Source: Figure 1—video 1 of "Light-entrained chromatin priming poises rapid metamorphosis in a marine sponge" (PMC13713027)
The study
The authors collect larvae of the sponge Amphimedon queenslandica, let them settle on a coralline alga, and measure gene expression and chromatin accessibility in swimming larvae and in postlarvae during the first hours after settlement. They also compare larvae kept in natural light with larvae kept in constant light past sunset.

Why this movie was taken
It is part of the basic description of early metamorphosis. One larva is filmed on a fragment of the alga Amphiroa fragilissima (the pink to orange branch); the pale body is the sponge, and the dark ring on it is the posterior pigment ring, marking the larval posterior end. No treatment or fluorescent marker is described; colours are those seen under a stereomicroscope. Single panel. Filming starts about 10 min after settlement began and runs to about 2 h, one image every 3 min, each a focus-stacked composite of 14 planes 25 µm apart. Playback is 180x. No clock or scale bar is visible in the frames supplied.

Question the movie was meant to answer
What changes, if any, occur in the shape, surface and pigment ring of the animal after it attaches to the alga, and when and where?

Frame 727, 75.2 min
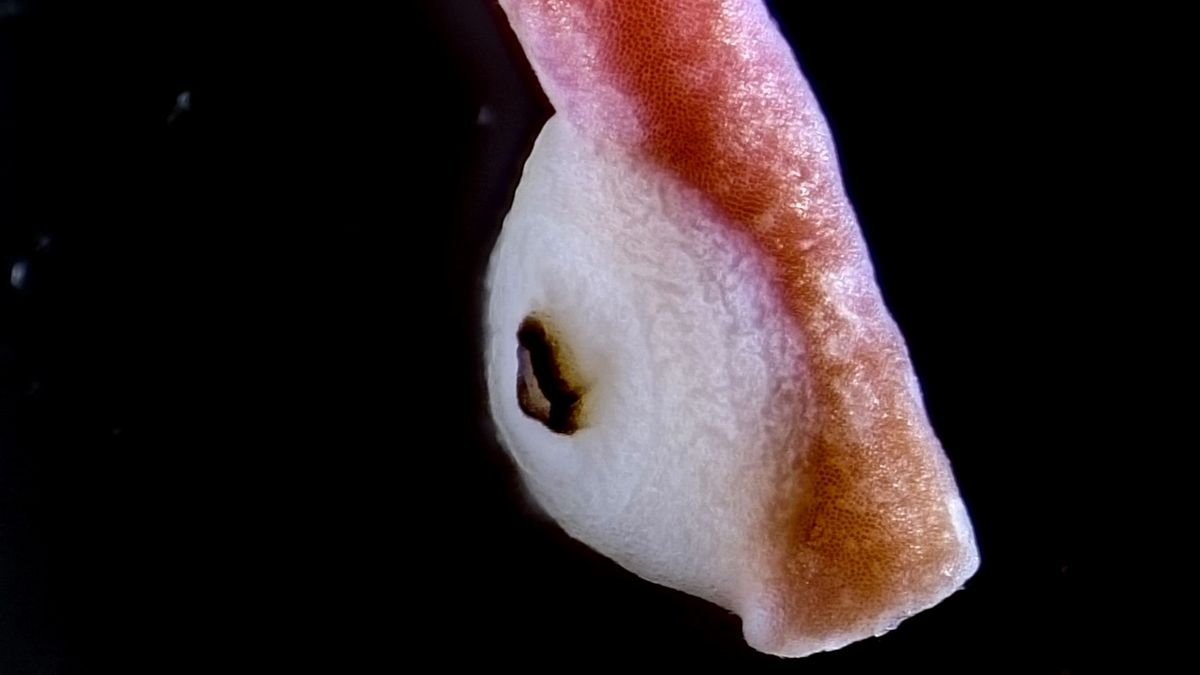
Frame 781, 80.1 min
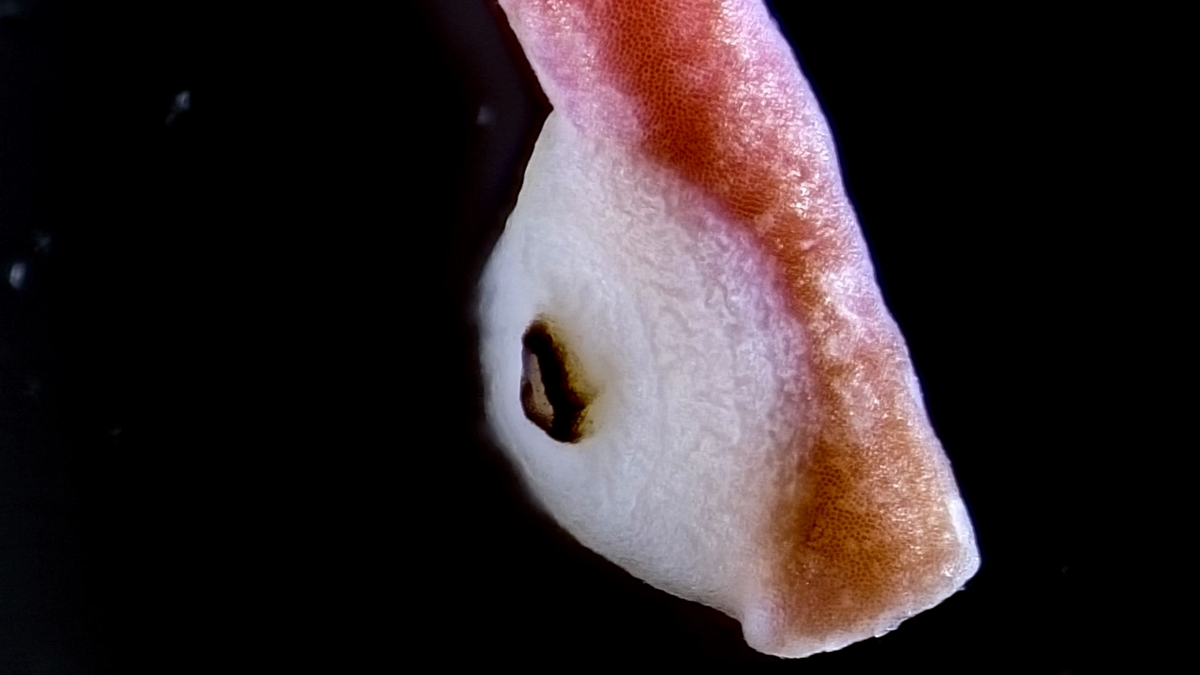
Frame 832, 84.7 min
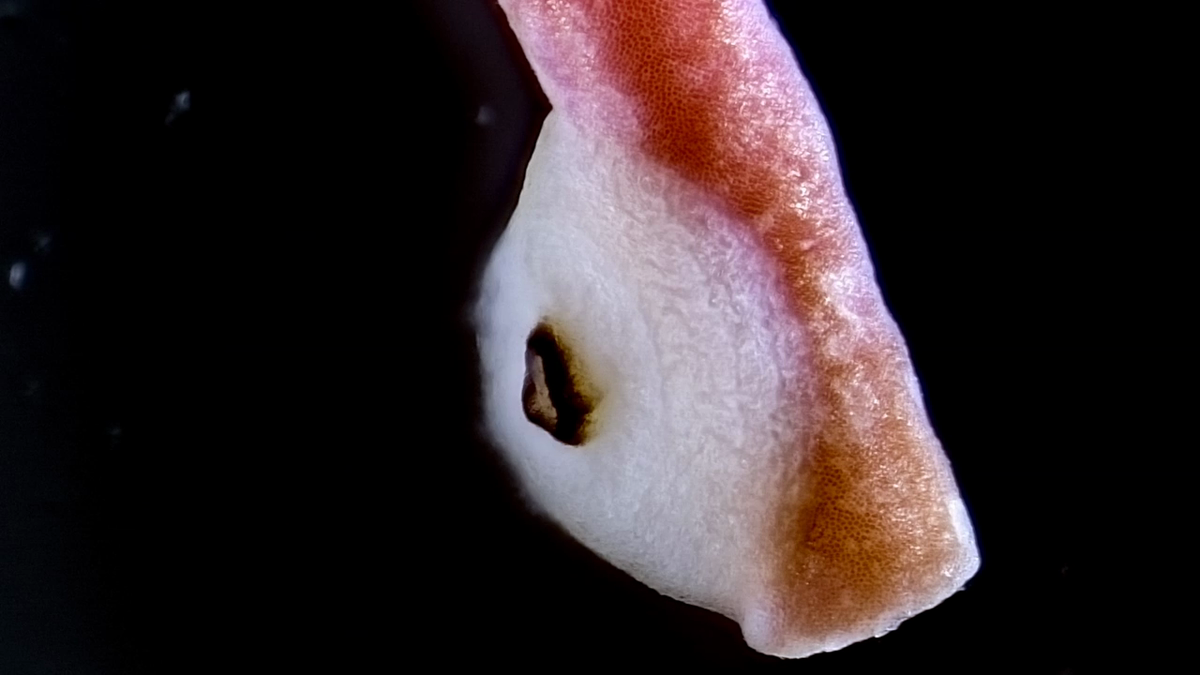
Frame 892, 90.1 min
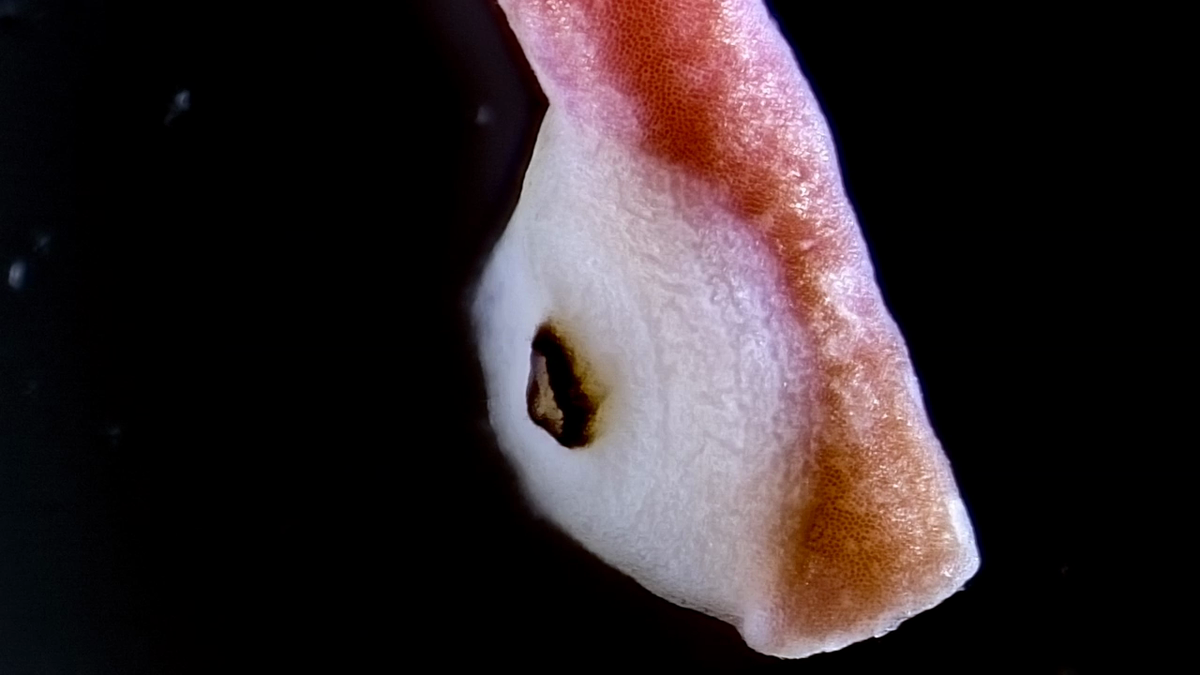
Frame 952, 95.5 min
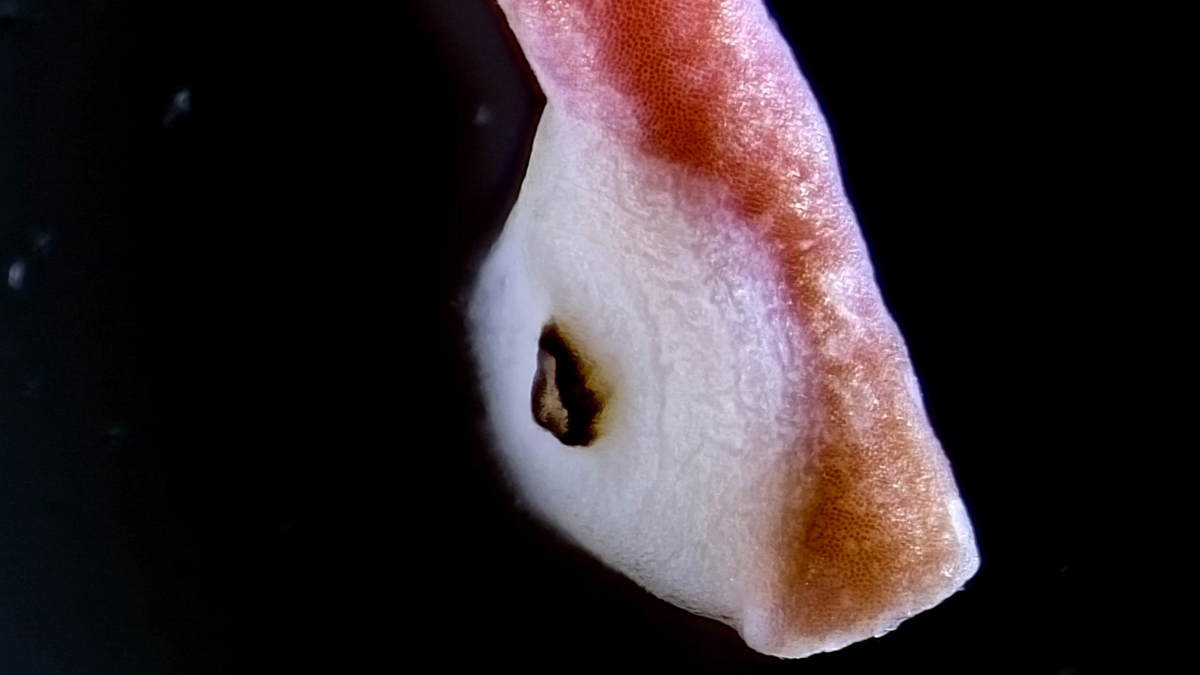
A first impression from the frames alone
The pole keeps sinking while the upper flank swells, then subsides. In the frames, the outer contour retreats until about 70-75 min. The upper flank beside the ring then bulges outward, peaks near 98 min and falls back by about 104 min (also clear in the kymograph), with perhaps a much smaller second rise near 114-117 min. Meanwhile the ring sinks until about 102 min, although the surface between ring and alga has stopped moving toward the branch. The pole thus changes from riding on a shortening body to infolding relative to its neighbours. In a muscle-less animal, a slow swell-and-relax event suggests regional epithelial contraction or displaced inner cells or fluid. The bulge begins before most of the renewed sinking and falls back at its end, so simple displacement by the pole does not fully explain it. Rotation could contribute.

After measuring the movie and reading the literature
Settling sponge larva's rear ring and flank converge
In one filmed sponge larva, the dark ring at its rear kept moving toward the alga while the body surface facing the camera turned back the other way, and the swelling next to the ring was small, out of focus and for the most part did not go down again.

The claim rests on one animal seen from one side. No depth data, second view or second animal exist, so whether the pole really folds inward, and why, is untested.

A larva of Amphimedon that has attached by its front end shortens, wrinkles and spreads over the alga. The first reader proposed that, late in the film, the rear pole keeps sinking while the flank beside it swells and then relaxes.

The swelling is there but smaller and less dynamic than described. After retreating, the outline moves outward by more than 5 px on 8 of 12 rays, about 13 px on average beside the ring. It falls back by more than 5 px on only 1 of the 12 rays; the kymograph exaggerates this because its line runs nearly along the edge. The second rise is noise. The lobe also goes out of focus as it appears, whereas the near flank and alga stay sharp. A blur control does not reproduce the shift at half maximum, but it does not model the real optics, so the lobe may be far-side tissue coming into view.

The in-focus surface gives a firmer result. At first, ring and flank both move toward the branch. Later they part: over the last eleven steps, 35 of 35 tracked flank patches move back outward by 7-18 px, six ring landmarks move inward by 11-18 px, and the two converge in 11 of 11 steps; the alga moves 1 px. The first reader saw the flank as stopped; it reverses. Patches immediately beside the ring move with it, so the convergence sits in a narrow zone. Relative convergence begins near 79 min, about when the outline turns, so the order of events does not separate causes.

A pole settling into a fold fits this narrow zone. Against it, the opening of the ring grows while its dark area falls, as pigment loss would give, and the convergence fades in the last two steps. Rotation combined with translation is not excluded.

In the passages read, the source paper uses the film only to illustrate loss of the larval axis. Its Figure 1A-C could not be opened; the checklist has nothing on this imaging. The nearest paper opened describes flattening, lateral migration and fading of the ring in this species; pole invagination is known in calcareous sponges at the other end. The cited morphogenesis study was not found and may hold this. What is left is a modest description of surface motion in one postlarva.

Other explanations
1. Regional epithelial contraction and relaxation (first reader): for, one shoulder rises and falls (1 of 12 rays beyond 5 px); against, the rest stays swollen, one event only, no second rise. About 10%.
2. Rigid rotation plus translation of the whole animal: for, the common early motion; opposite signs are possible if ring and flank lie at different depths; against, the animal is attached, the basal outline does not slide back, and the change of direction is narrow. Not excluded. About 20%.
3. Defocus or stacking artefact for the bulge: for, blur grows with the bulge, the stack spans a fixed depth, images were brightened, denoised and sharpened, background glow rises 0 -> about 15; against, the blur control. The control used one blurred frame, not the real optics or P-Max stacking, so it is not conclusive. About 15% for the bulge; under 5% for the ring-flank convergence, measured on textured in-focus surface.
4. Inner cells or fluid displaced as the pole sinks: the first reader argued that the bulge came first; with convergence starting about k25 and the outline turning at about k24 that argument is weak, so this rival stays open. Cannot be separated from the main reading.

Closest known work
Nearest opened: PMC4021757 (passages). Same species: anterior attachment, flattening, lateral cell migration into a mat, ring pigment still visible but disappearing at mat stage. Left as new: only the live, minute-scale opposite motion of ring and flank in one animal.
PMC5118744 (passages): scores flattening along the axis and beginning of ring resorption as signs of metamorphosis; no kinematics.
PMC4782300 (passages): ciliation and chamber timing in the same species; nothing on the pole in the passages read.
PMC3447736 (passages): flattened postlarva only.
PMC12492467 (passages): calcareous sponges, the anterior ciliated pole invaginates within about 10 min. Pole infolding at metamorphosis is thus known, in another class, at the opposite pole and faster.
PMC11883242 (passages): contractions of filmed freshwater sponges, a different stage; not a test.
Not opened: Leys & Degnan 2002, Blard et al. 2026.

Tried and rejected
Dense optical flow was too noisy, replaced by checked template matching. First grid used overlapping patches, which are not independent; repeated with non-overlapping patches and matched ring landmarks. First ring tracking was clipped, redone. First lobe sharpness box included the ring, redone. Rejected: whole-branch drift as the cause; second rise at 114-117 min; subsidence of the whole lobe; my own earlier statement that ring and flank travel strictly together until 90 min (a check shows relative convergence from about 79 min); my use of falling dark ring area as evidence for infolding (the opening grows). Two of 8 ring landmarks and 13 of 48 flank patches failed the tracking check and were dropped. Literature searches for late pole infolding in demosponges gave no match, limited to open papers by title and abstract.

